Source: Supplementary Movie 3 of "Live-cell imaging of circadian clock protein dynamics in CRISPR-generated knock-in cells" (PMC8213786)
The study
The authors use CRISPR to attach fluorescent proteins to the circadian clock proteins PER2 and CRY1 at their own genomic loci in human cell lines, and follow these proteins in single living cells over several days.

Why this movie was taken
It is part of the basic description of cells with one tagged clock protein. It follows the nucleus of a single U-2 OS (human osteosarcoma) cell carrying a PER2-mClover3 knock-in. Green is the mClover3 channel and reports the PER2 fusion protein made from the endogenous locus; signals are very low, and untagged cells also show some autofluorescence in this channel. Clocks were synchronized with 1 µM dexamethasone for 30 min, then washed. Single panel, widefield fluorescence, one frame per hour; the printed clock gives time after synchronization, from 2 h to 72 h. The movie has no scale bar.

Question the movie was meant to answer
How do the level and location of PER2 signal in and around a single nucleus behave over three days after synchronization?

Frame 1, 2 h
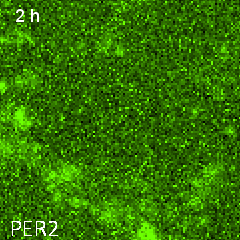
The system is the circadian feedback loop of one U-2 OS cell. From other work, CLOCK and BMAL1 drive transcription of PER and CRY genes; PER2 protein accumulates over hours, binds CRY and CK1, enters the nucleus and represses its own activators. CK1 phosphorylation then marks PER2 for proteasomal destruction, repression lifts, and the cycle restarts in about a day. Because mClover3 is fused to PER2 at its own locus, the signal should report protein at natural abundance, balancing synthesis against degradation. Dexamethasone acts through the glucocorticoid receptor, which is known to induce PER genes and so bring the cells' clocks into a common phase; the movie asks whether nuclear PER2 then rises and falls over three days.

At 2 h the nucleus holds little or no detectable PER2: the broad central region, probably the nucleus, is as dim as the noise. This fits a cell in which any newly induced PER2 message has not yet yielded much protein. The cytoplasm around it contains brighter irregular patches, which are more likely autofluorescence, perhaps from lysosomes or mitochondrial flavins, than PER2, although a cytoplasmic PER2 contribution cannot be excluded from this frame alone. Whether these patches cycle will help to decide.

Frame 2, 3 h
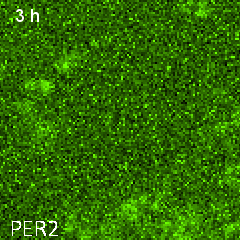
The nucleus still shows no PER2 accumulation above the noise: the central region stays as dim at 3 h as it was at 2 h. If dexamethasone has induced PER2 message, the protein made so far is probably too scarce to detect, because translation, mClover3 maturation and nuclear import all take time while CK1-directed turnover removes PER2.

The cytoplasmic patches have rearranged within the hour. The strong ones beside and below the nucleus are gone from their earlier places, and fainter ones lie elsewhere around it. Such mobile, clumped signal suits autofluorescent organelles carried along microtubules, or displaced as the cell moves, better than a diffuse pool of PER2. Their apparent dimming could reflect organelles leaving the plane of focus or some bleaching, so I would not read it as PER2 degradation.

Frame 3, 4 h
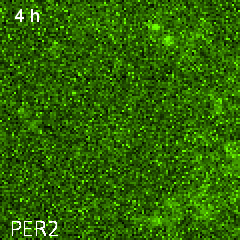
PER2 has still not accumulated detectably in the nucleus at 4 h: the central region is no brighter than the noise, and its border with the cytoplasm is hard to place. Any PER2 made since the dexamethasone pulse is therefore below what this channel can resolve. That need not mean that synthesis is absent, because a short-lived protein expressed from its own locus can turn over at a low level that widefield background hides.

The cytoplasm has changed its pattern again. The clumps on one flank of the nucleus have faded, two compact spots now lie near the opposite upper side, and diffuse patches persist toward the lower flank. This reshuffling without a matching nuclear rise supports the earlier reading of mobile autofluorescent organelles, probably lysosomes, rather than PER2 waiting for import. With one frame per hour, individual organelles cannot be followed, so their routes remain unknown.

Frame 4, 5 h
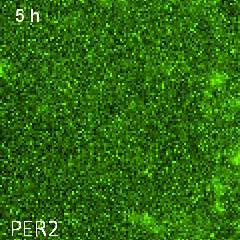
PER2 remains undetectable in the nucleus at 5 h: the central region is still at noise level, with no step up from 4 h. Synthesis has not yet outrun degradation enough to show above the widefield background, so the frames cannot separate a slow early build-up from none at all.

Only the surrounding cytoplasm has visibly changed. The two compact spots near the nucleus at 4 h are no longer there, while a broader patch has appeared farther along the same flank and elongated clumps lie around the lower periphery. The patches now form a loose, lopsided arc that leaves the centre empty, which modestly supports placing the nucleus there. Such crowding on one side would suit lysosomes or other autofluorescent organelles gathered near the microtubule-organizing centre, but that is a guess, since neither is labelled. The new patch need not be the old spots relocated; organelles may equally have entered or left focus.

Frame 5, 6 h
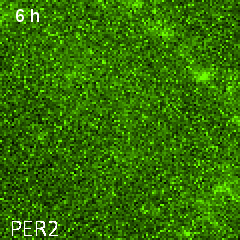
PER2 is probably starting to build up in the nucleus by 6 h: the central region has gained a smooth, diffuse haze that was absent at 5 h and that now stands above both flanks, while the lower flank stays nearly as dark as before. Averaged over the whole central region this gain is well above pixel noise, although no nuclear outline can be drawn yet. PER2 entering the nucleus should give a smooth signal like this; out-of-focus cytoplasm could still contribute. A rise that persists over the coming hours would show synthesis outrunning degradation.

The cytoplasmic organelles have also shifted. A compact, brighter cluster now lies on the upper flank, slightly closer to the centre than the patch seen there at 5 h, and fainter clumps extend the arc over the top of the nucleus. The elongated clump below the nucleus has faded, while the lower flank keeps diffuse patches. One cluster strengthening as another fades still suits moving or refocusing autofluorescent organelles, probably lysosomes, better than a cell-wide change in PER2.

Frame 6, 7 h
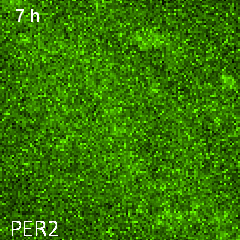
PER2 is accumulating in what is probably the nucleus by 7 h. The haze first seen at 6 h has strengthened again, as a continuing rise in PER2 would predict, and it now fills an elongated, slanting body that stands above the regions on both sides of it. The band is therefore more likely to be the nucleus itself, lying obliquely, than a cytoplasmic signal spilling past a round nucleus. Its border is still soft, so a contribution from PER2 in the cytoplasm or from out-of-focus autofluorescence cannot be excluded. The early build-up is gradual, over at least two hours, as expected if new protein is imported about as fast as it is made.

The cytoplasmic organelles changed separately. The compact cluster bright on the upper flank at 6 h is gone from that place; a weaker patch lies farther out, and a broader one sits above the nucleus. They may be the same organelles dispersed, or different ones coming into focus. Losing such a strong local signal within an hour, while the smooth central signal rises, again fits mobile autofluorescent organelles, probably lysosomes, better than PER2 degradation.

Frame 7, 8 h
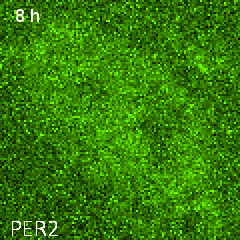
PER2 is now clearly accumulating in the nucleus. The smooth signal fills an elongated, oblique body, and its excess over the flanking regions has nearly doubled since 7 h. The body is bounded, most sharply against the dark lower flank, and contains small darker gaps. These are probably nucleoli, which PER2 would be expected to leave empty, so they identify the body as the nucleus even though no nuclear marker is present. A rise sustained for a third hour is what synthesis outrunning CK1-directed degradation would produce. Since the signal has been diffuse and central from its first appearance, without a bright cytoplasmic pool beforehand, nuclear import seems to keep up with synthesis; in mouse cells with a PER2-VENUS knock-in, PER2 was likewise nuclear whenever it could be detected (PMC4963210).

The cytoplasmic clumps above the nucleus and at the far flank at 7 h are gone from those places, and a small elongated streak now lies between their former positions. They do not rise with nuclear PER2, so this remains more like organelle rearrangement than PER2 turnover.

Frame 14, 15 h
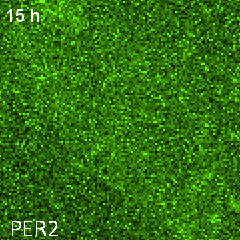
PER2 passed through a complete nuclear peak in this interval. The rise continued from 8 to 9 h, levelled off at 10-11 h, and then turned into a steady fall: nuclear signal above the surroundings roughly halved between 11 and 14 h, and at 15 h about a third or less of the peak remained as a weak haze. From 8 to 14 h the signal filled the same elongated, oblique body, and the nucleolus-like gaps stayed visible inside it while it dimmed. Their persistence argues that the nucleus stayed in focus, so the drop mainly reports loss of PER2; only by 15 h, when the outline blurs, could defocus add to it. No nuclear marker confirms the compartment, but CRY1-tagged nuclei in the companion movies show similar dark gaps.

The rise means that synthesis and import outran degradation for about five hours. The fall fits repression of new PER2 synthesis plus continued CK1-directed proteasomal turnover. A drop by half in about 3 h is plausible with some residual synthesis, since PER2-VENUS in mouse tissue has a half-life of about 2 h when translation is blocked (PMC4963210). Bleaching alone cannot explain the preceding rise. A second rise about a day later would distinguish a circadian rhythm from a single response to dexamethasone.

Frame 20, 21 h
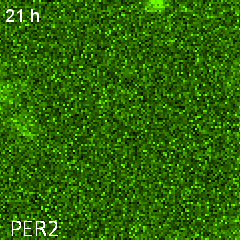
PER2 has entered a trough: the nucleus holds no detectable protein by 21 h. A weak diffuse haze still crossed the centre at 15-17 h, then flattened, and from about 19 h the nuclear region cannot be told from noise. The tail was slower than the main drop at 13-15 h, as expected if degradation is removing the last PER2 while new synthesis stays low. Probably PER-CRY repression still holds, or has lifted too recently for new protein to build up; transcription is not visible here, so the frames cannot say which.

A compact body, far brighter than its surroundings, appeared beside the presumed nucleus at 17 h and lay at the field edge at 18-19 h. A similar spot sits along the upper edge at 20-21 h, possibly the same body. It is probably an autofluorescent organelle cluster or cell debris, since it brightens while nuclear PER2 stays low. If the crop follows the nucleus, cell migration could explain some of these displacements.

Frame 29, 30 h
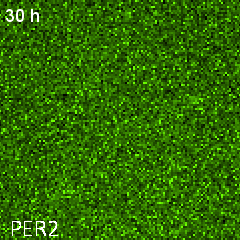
PER2 is at its lowest from about 21 to 24 h, then may begin to return by 28-30 h. At 23 h signal lies along both flanks with a darker corridor between them, so the probable nucleus holds less signal than the cytoplasm beside it. By 29-30 h a very weak, smooth haze stands slightly above the flanks, about a fifth of the first peak, without a clear border. That is too faint to be sure of alone, but the time is right: the first rise began at about 6 h, so a clock of about 24 h would restart visible accumulation at about 30 h. PER-CRY repression has probably been lifting as these proteins decline, letting CLOCK-BMAL1 restart *PER2* transcription before protein becomes visible, though the message cannot be seen here.

Signal outside the nucleus was transient. An elongated patch strengthened at the field edge at 22 h and had gone by 24 h, a compact spot then lay on the opposite lower side, and a diffuse streak lay above the centre at 26 h before fading. Such changes suit autofluorescent organelles, or parts of neighbouring cells passing through the crop, better than cycling PER2.

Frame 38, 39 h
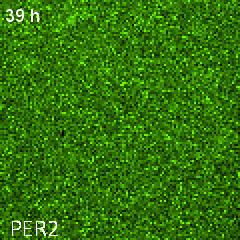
PER2 makes a second, weaker rise in the probable nucleus. A smooth signal builds from 30 h, stands highest above its surroundings at 33-36 h and weakens at 37-39 h, when the field is nearly even again. It fills an elongated body with darker regions along both long sides, a nucleus-like form rather than a cytoplasmic patch, although its outline is soft and nucleolus-like gaps cannot be resolved at this level. The peak comes about 24 h after the one at 10-11 h, as expected if CLOCK-BMAL1 restarted *PER2* transcription after repression lifted, so it favours a circadian clock over a single response to dexamethasone. Some autofluorescence may add to the haze, but the patches seen earlier were clumped and changed within an hour, whereas this signal is smooth and lasts several hours.

The second pulse reaches only about a third of the first. A PER2-mScarlet-I cell in the companion movie behaves similarly, with a clearly nuclear but much lower second wave at 33-37 h. The first pulse may have been boosted by direct dexamethasone induction of *PER2*, which would not recur; bleaching of stable mClover3 matters less for newly made protein. Chance variation is another possibility, since in single mouse fibroblasts PER2 rhythms vary far more from cycle to cycle in amplitude than in period (PMC3315561).

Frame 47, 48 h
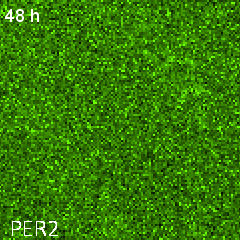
PER2 declines into a second trough between 39 and 48 h. The faint excess of the nucleus over its flanks that was left at 39 h dwindles, and by about 46 h nothing stands above noise. Counting from the peaks at 10-11 h and 33-36 h, a clock of about 24 h would place a trough around 44-48 h, so this low level is where a running clock should be. The fall probably again combines repression of synthesis with CK1-directed turnover, but from so weak a peak its speed cannot be judged. The whole field meanwhile brightens slowly and evenly, which reflects background and not PER2.

Faint signal gathers along two flanks at 44-45 h with a slightly darker corridor between them, and at 48 h only a weak, irregular patch remains on the upper flank. The corridor is probably the PER2-poor nucleus between autofluorescent cytoplasm, as at 2 h and 23 h, though it has no sharp border and the patches change from hour to hour. If the clock is still running, PER-CRY repression is probably easing now, and nuclear PER2 should rise again at about 56-60 h.

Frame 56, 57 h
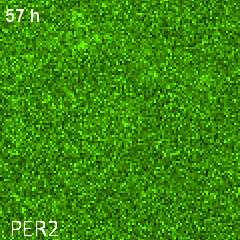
PER2 shows no clear third nuclear rise by 57 h, although the predicted window has only just opened. The presumed nucleus stays at noise level through 50-53 h, as expected of a trough. The whole field then becomes brighter between 54 and 55 h, including its darkest parts, and stays so at 56-57 h. A rise shared by nucleus, cytoplasm and surroundings within one hour is a background change rather than PER2 synthesis, because import should raise the nucleus above its flanks, and no nuclear border or nucleolus-like gap appears as at 8-14 h.

The more distinct signals are clumped. A small patch lies on one flank at 50-51 h, elongated clumps lie at the opposite upper side at 54 h, and irregular clumps lie over the centre at 55 h. By 56 h only diffuse signal remains above the centre, with a weaker spot there at 57 h. Clumps that cross the nuclear region for a single hour suit autofluorescent organelles, perhaps displaced with the cell or belonging to a neighbour, and not a PER2 wave. If the clock still cycles, its PER2 peak is now too low to detect against this brighter background, or is still building; a bounded nuclear signal by about 60 h would favour the latter.

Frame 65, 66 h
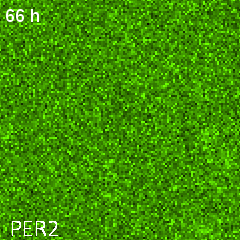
PER2 does not accumulate visibly in the nucleus through the predicted third peak. No bounded nuclear signal forms by 60 h, and the centre never stands clearly above its flanks up to 66 h. The field-wide brightening persists without becoming nuclear, which agrees with its being background. A pulse as strong as the one at 33-36 h should still have shown; a weaker one could be hidden.

A stopped clock is only one explanation. PER2 could still cycle below widefield detection, or the nucleus could have left focus or the crop. In other work, population rhythms fade largely because cells drift out of phase (PMC3315561), but that cannot explain low signal in one cell. Chance variation in cycle amplitude is more plausible. A longer period could also delay the peak: the PER2-mScarlet-I cell of the companion movie has its third nuclear wave only at about 60-66 h, stronger than its second, so loss of the third wave is not a general property of these knock-in cells.

Away from the centre, a small patch at 60 h is gone by 62 h, another appears near the field edge at 64 h, and weak patches lie along one flank at 66 h. They probably reflect autofluorescent organelles or neighbouring cells.

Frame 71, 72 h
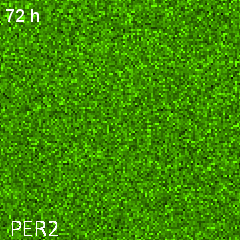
PER2 stays undetectable in the nucleus from 66 to 72 h: no bounded signal forms, and by 72 h the field is almost even noise. A 24 h clock counted from the peaks at 10-11 h and 33-36 h would be in or near its trough here, so this silence cannot tell a running clock from a stopped one. A third peak delayed by several hours should also have shown by now unless it was weak.

Away from the centre, the weak flank patches of 66 h give way to a diffuse patch near the field edge at 68 h. A small spot lies there at 69 h, with only faint traces at 70-71 h and nothing distinct at 72 h. These are probably autofluorescent organelles or part of a neighbouring cell.

Over three days, this cell shows one strong nuclear PER2 pulse, peaking at 10-11 h, and a second, roughly three times weaker, at 33-36 h, with no detectable third. Two peaks about 24 h apart fit synthesis followed by repression and degradation in a circadian cycle, but two unequal peaks do not establish a sustained rhythm.

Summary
The circadian clock is a delayed negative feedback loop. From other work, CLOCK-BMAL1 drives *PER2* transcription, PER2 enters the nucleus with CRY and represses its own activators, and CK1-directed degradation then lets the cycle restart after about a day. In this cell, dexamethasone synchronization was followed by a lag: to 5 h the probable nucleus was as dim as the noise, with brighter cytoplasmic patches around it. PER2 then built up steadily from 6 h in an elongated body with nucleolus-like gaps, peaked at 10-11 h, fell by about half by 14 h and left only a weak haze at 15-17 h. This fits synthesis and import outrunning degradation, then repression and turnover. A trough at 21-24 h was followed by a second nuclear rise, highest at 33-36 h at about a third of the first, and a second trough by about 46 h. No third wave was detectable to 72 h. A field-wide brightening at 55 h was background. The patches, probably autofluorescent organelles, shifted hourly and did not follow the pulses.

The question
Largely answered for the first two days. PER2 rose and fell twice, with peaks about 24 h apart, and the second was much weaker. Its location was nuclear as far as can be judged: the first pulse filled a bounded body with nucleolus-like gaps from 8 to 14 h, and the second a similar but soft-edged body, without a nuclear marker to confirm it. From its first appearance the signal was central and diffuse, with no bright cytoplasmic pool before it, although weak cytoplasmic PER2 cannot be excluded. In the troughs, as at 2, 23 and 44-45 h, the nucleus was no brighter than the cytoplasm or darker than it. The third day gave no detectable wave, so the movie supports a circadian cycle but neither establishes a sustained three-day rhythm nor shows that the clock stopped.

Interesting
Nuclear PER2 built up over about five hours, from 5-6 to 10-11 h, without a visible cytoplasmic stage. This argues against storage in the cytoplasm followed by a sudden gated entry, and agrees with mouse PER2-VENUS cells, in which PER2 was nuclear whenever it was detected (PMC4963210). Confidence is moderate, because weak cytoplasmic protein would be hidden; imaging every few minutes with a nuclear marker and z-stacks would test it.

The second pulse was about three times weaker than the first, and the third undetectable. Direct glucocorticoid induction of *PER2* may have boosted the first, and a PER2-mScarlet-I cell in the companion movie also has a much lower second wave. Yet that cell's third wave, at about 60-66 h, exceeds its second, so chance variation in amplitude, which is large in single fibroblasts (PMC3315561), probably matters too. Confidence is fairly high that the second peak is weaker, but low on the cause. Synchronizing with forskolin or a serum shock, or mutating the *PER2* glucocorticoid response elements, would help.

The cytoplasmic patches, strong at 2 h, were weaker through most of the later movie. They may be lysosomes or flavin-rich mitochondria that bleached, changed metabolically or left the crop. Specks outside the nucleus also occur in the companion CRY1-mClover3 cell, whose PER2 is untagged, which supports autofluorescence. Confidence in the fading is moderate, because the background rose late on, and low in its cause. Untagged cells imaged identically, with LysoTracker or a mitochondrial dye and varied light dose, would separate these.

